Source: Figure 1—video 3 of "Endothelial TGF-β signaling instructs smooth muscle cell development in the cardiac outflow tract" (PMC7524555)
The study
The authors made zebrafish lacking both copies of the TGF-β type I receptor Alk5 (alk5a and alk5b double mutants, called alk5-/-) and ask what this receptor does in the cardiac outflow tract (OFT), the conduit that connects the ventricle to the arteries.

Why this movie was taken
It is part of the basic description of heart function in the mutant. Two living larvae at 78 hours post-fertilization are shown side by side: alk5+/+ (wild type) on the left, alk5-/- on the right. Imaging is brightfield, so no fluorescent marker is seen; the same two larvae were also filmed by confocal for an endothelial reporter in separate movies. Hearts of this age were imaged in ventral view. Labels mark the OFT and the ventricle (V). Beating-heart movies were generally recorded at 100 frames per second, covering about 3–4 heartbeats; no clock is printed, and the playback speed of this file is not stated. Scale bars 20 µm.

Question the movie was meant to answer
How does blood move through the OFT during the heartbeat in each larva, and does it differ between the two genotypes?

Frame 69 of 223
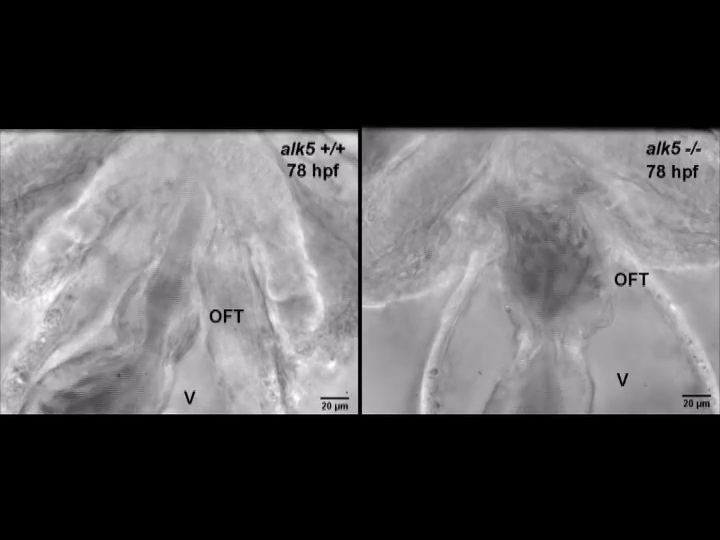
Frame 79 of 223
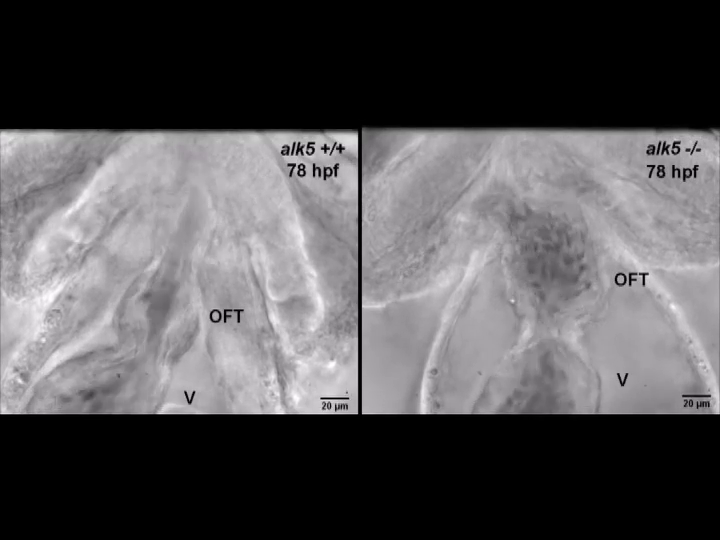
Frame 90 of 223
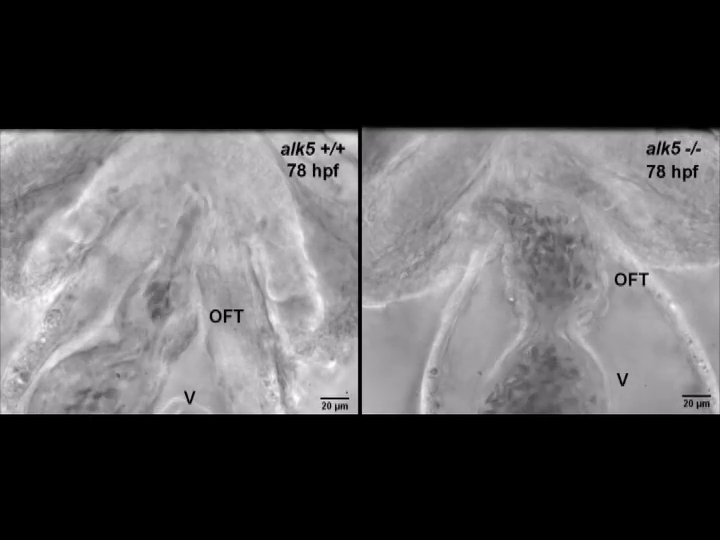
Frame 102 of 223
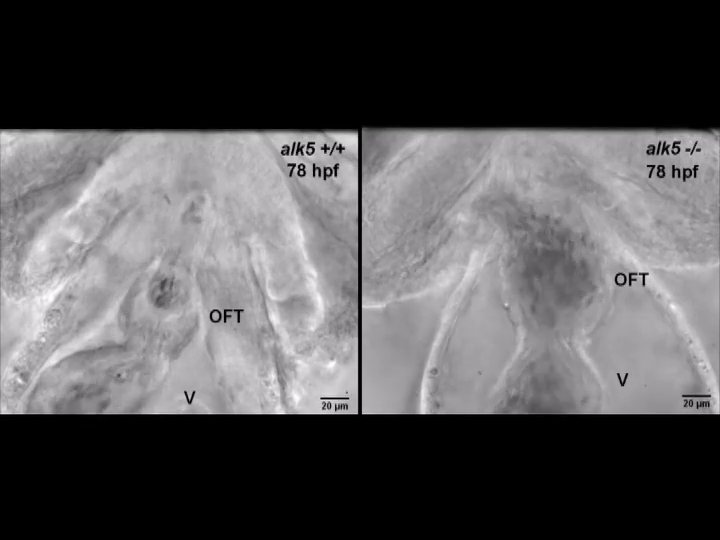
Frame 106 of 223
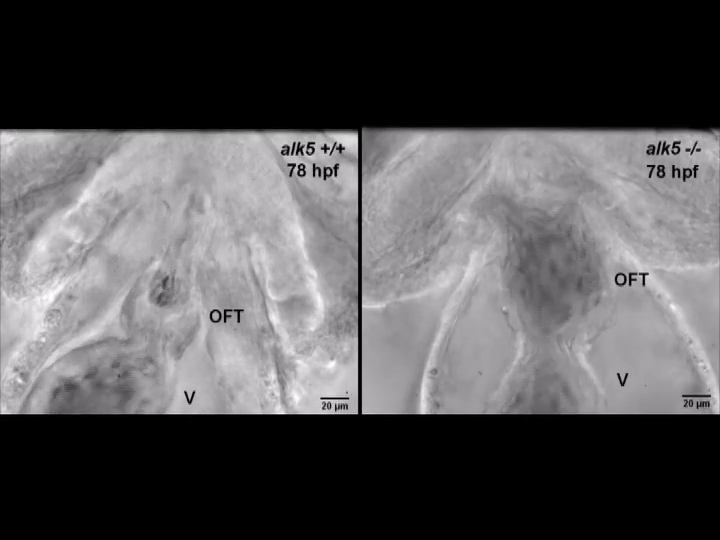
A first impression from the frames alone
A small bright midline point appears at the neck partway through each reflux, possibly late or partial closure of the junction. Seen: while the pool is still shrinking, the neck turns pale and pinched and a small bright point sits at its centre (about frames 13-19, 76-83, 139-146, 204-209). It is not evident in mid-ejection (46, 106, 171) or at end-diastole (32, 95, 158). Inference: opposed inner walls or primitive leaflets may meet here, too late to stop the first reflux. The junction would then be slow rather than permanently open, and later pool shrinkage would need plasma leak or another exit. The notes treat the pale neck only as smeared cells.

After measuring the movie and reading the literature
Mutant heart outlet pinches shut late and briefly
In the one mutant fish larva filmed, the narrow neck between the heart's pumping chamber and its ballooned outlet pinches together every beat, later and for a shorter time than in the one normal larva seen; the bright "point" itself is only the inner right wall moving inward, and whether the pinch is watertight was not tested.

Untested first: no tracer, no z-resolved imaging and one larva per group, so watertight closure, cause and genotype effect are all unproven.

At 78 hpf the zebrafish outflow tract has no functional leaflets, and backflow must be limited by the narrow bulbo-ventricular neck itself. The first reader saw a bright midline point there in the alk5-/- larva during pool shrinkage and asked whether the junction closes late.

The point is not what it seemed. It sits about 5 px right of the neck midpoint, at the end of a bright streak on the inner right wall that is also visible in ejection, 10-12 px further out, with similar contrast. Midline spots are a little brighter in the pinch than in mid-ejection, but brighter still at other phases.

The pinch is real. In 4 of 4 beats the neck walls approach from about 65 to 48 px and the lumen pales, after repeated and blended frames were removed.

The endothelial movie of the same larva shows what happens. In 3 of 3 beats the two sheets draw together at about frame 44-47, meet until about 55, and part before the next ejection. So, in this plane, the neck is not permanently open. Contact follows the ventricle's smallest width (frames 40-42), when the OFT has done about half its recoil. Brightfield agrees: about 47% of pool shrinkage comes after full pinch (one beat).

In the one wild-type larva walls meet when about 15% of OFT narrowing is done, while the ventricle still contracts, and stay together until just before ejection. Contact lasts about 39% of the beat against about 22% in the mutant, by eye. In the one rescued larva contact also comes early and lasts long.

Against this: the mutant barrier measure rises from frame 35-37, earlier than visible contact; one gap measure never reached zero; and the wild-type automatic measures failed. Small ring-like profiles between the mutant walls could be residual lumen.

Seen, then, is late and brief wall contact in one mutant larva. That it causes the reflux, or results from Alk5 loss, is inference. Where the remaining pool volume goes is open; dextran lies between smooth muscle cells at 96 hpf in 7/11 mutants.

The paper reports retrograde flow and its videos display the contact; I found no closure timing in the passages read, and Figure 5 was not opened. The nearest known work is bidirectional flow before valves form and regurgitation in ltbp1/3 mutants. The authors' 15 larvae per genotype (Fig 1K) could test it.

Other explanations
1. The point is refraction at a curved wall or an inner wall fold: 0.9 for the point. It is continuous with a streak seen all through the beat. It does not explain the endothelial contact.
2. The neck is permanently open and pale only from cell smear or an empty ventricle: 0.07. For: pallor starts before the full pinch. Against: walls move in by about 16 px (4 of 4 beats) and endothelium meets in the same larva (3 of 3 beats).
3. Walls meet in this plane but lumen stays open above or below: 0.35. Only single planes exist; small ring-like profiles lie between the walls at frames 97-103 of video 2, either cushion cells or residual lumen; the measured gap never reached 0.
4. The timing difference comes from orientation, focal plane or individual variation: 0.35. One larva per group.
5. Reflux continues through the whole shrinkage: 0.25. In the pinch the upper pool moves down about 2-4 px per source frame, the lower pool about 0-2 px with one -8 outlier, and the neck moves up about 1 px; this fits recoil better than through-flow, but plasma is invisible. Late shrinkage to the arches, out of plane or by plasma loss is unresolved.

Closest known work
Nearest opened: PMC6779468 (passages), an eLife 2019 OFT valve study: in normal zebrafish, OFT flow is bidirectional until functional leaflets at 144 hpf, and the reversing window shortens with age. Same: reflux through a leaflet-less neck is normal at this stage. Differs: no alk5 loss; no timing of wall contact against recoil in the passages read. 
PMC8990920 (passages), ltbp1/ltbp3 double mutants: OFT aneurysm with aortic regurgitation at 3-5 dpf, TGF-beta pathway. Same: dilated OFT with regurgitation. Differs: no closure timing in the passages read. 
PMC13125888 (abstract only), fibrillin-3 mutants: bulbus dilation and valve abnormalities. 
PMC7524555: source paper, opened. 
Left as new: only the timing of neck contact relative to ventricular end-systole and OFT recoil in 1 alk5-/- larva against 1 wild type and 1 rescued larva.

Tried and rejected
Template-matched velocity in the neck was unreliable because wall texture dominates. Largest-passable-gap and row-gap measures of the confocal neck failed through leakage across dim walls or bad seeds. The barrier measure was usable in mutant and rescue, flat in wild type, so wild-type contact was timed by eye; the mutant barrier also rises early, against late closure unless read as haze. A search for a separate midline spot found none specific to the pinch. The bright bead on the left outer wall (x about 510) is another object, visible all beat.

